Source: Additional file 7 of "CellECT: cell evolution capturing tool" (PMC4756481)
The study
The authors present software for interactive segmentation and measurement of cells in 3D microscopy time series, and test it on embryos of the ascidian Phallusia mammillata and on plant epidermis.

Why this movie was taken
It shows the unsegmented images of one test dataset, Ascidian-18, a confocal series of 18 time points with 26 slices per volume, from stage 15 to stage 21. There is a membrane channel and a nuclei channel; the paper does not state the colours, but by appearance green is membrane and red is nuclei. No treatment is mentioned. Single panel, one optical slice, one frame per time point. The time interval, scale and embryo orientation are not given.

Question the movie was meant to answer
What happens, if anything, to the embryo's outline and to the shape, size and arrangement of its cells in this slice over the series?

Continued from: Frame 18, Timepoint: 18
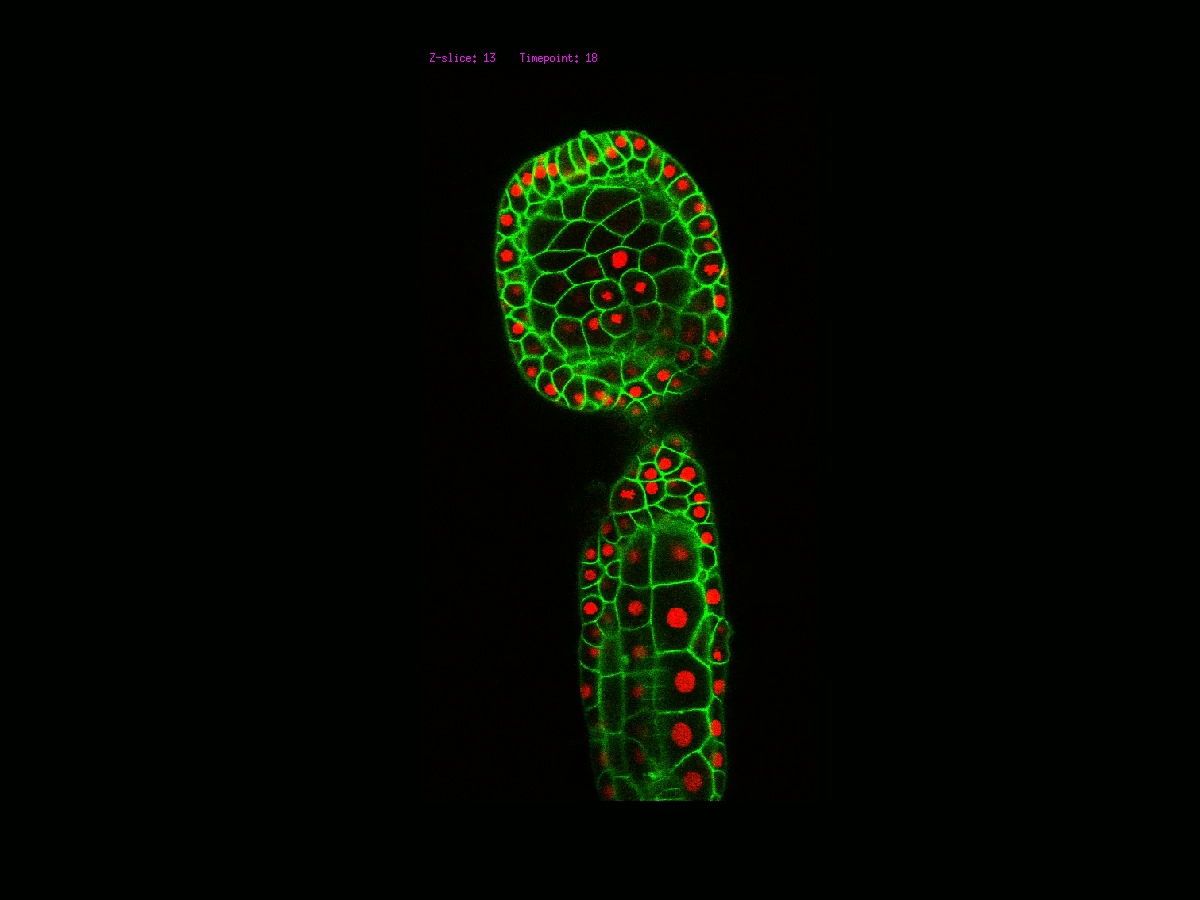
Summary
The embryo turns a compact ball of few, lineage-patterned cells into a trunk and tail by combining ordered division, cell-shape change and rearrangement beneath a continuous epidermis. At timepoint 1, paired inner cells lie across a midline inside an oval epidermal layer. By 4, midline divisions have swept from the future tail toward the future trunk, the first along the axis and the next across it, splitting inner cells with little lengthening. By 7, one end tapers into a tail bud. Around 10, a second wave along the axis adds rows in the tail as the waist forms, while trunk cells still divide across the axis. From 12 to 18 the tail lengthens, narrows and bends, while large muscle-like cells stay undivided and elongate. The epidermis passes through a burst of division at 12–14, and inner trunk cells, probably endoderm, keep dividing. Rung-like membranes at 15 and 16 mark the notochord's edge; deeper slices at 18 show a single file of discs, so intercalation has happened, though it was not watched. By 18 the tail tip has left the field and the neck has largely left the plane.

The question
The movie answers the question largely for outline, partly for cells. The outline clearly changes: an oval (1) tapers (7), gains a waist between trunk and tail (10–12), then extends a long, bent tail (14–18). It is about half as long again by 16, before the tip leaves the field. Inner cells become smaller and more numerous in the slice, mitoses show that division contributes, epidermal cells and nuclei shrink at 12–14, and tail cells become arranged in longitudinal files. The large muscle-like cells are the exception, staying big and elongating. Tilt, rolling and bending bring different cells into the slice, so cell counts, some sizes and apparent rearrangements are uncertain. The gap at 18 is the neck leaving the plane, since neighbouring slices show it intact. Without a scale or time interval, rates cannot be given.

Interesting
1. Midline division orientation depends on region rather than only on time: future tail cells divide along the axis (1–2 and 9–11), trunk cells mostly across it (3–7, 9–12, 17), and left and right partners often divide one timepoint apart. Before gastrulation, Phallusia spindles mostly align with the cell's long apical axis (PMC5319837), so cell shape may explain it, with lineage-set timing. I am fairly sure of the pattern, not the cause. Faster 3D lineage tracking with a spindle marker, then altering cell shape or planar polarity, would test it.

2. The muscle-like cells have much larger nuclei than the epidermis (14–18). Part of the contrast arises because epidermal nuclei shrink as those cells divide at 12–14, while the muscle-like cells do not divide. Nuclear size may simply scale with cell volume, or these cells may replicate DNA without dividing. The size difference is clear within the slice; the mechanism is a guess. Measure 3D nuclear volume, DNA content and EdU uptake, with a muscle marker.

3. Front surface cells become tall and narrow (16–18), possibly forming adhesive papillae or anterior neural tissue. I am moderately sure of the thickening, since oblique cutting could exaggerate it. Measure cell height in 3D and stain for papilla and neural markers.

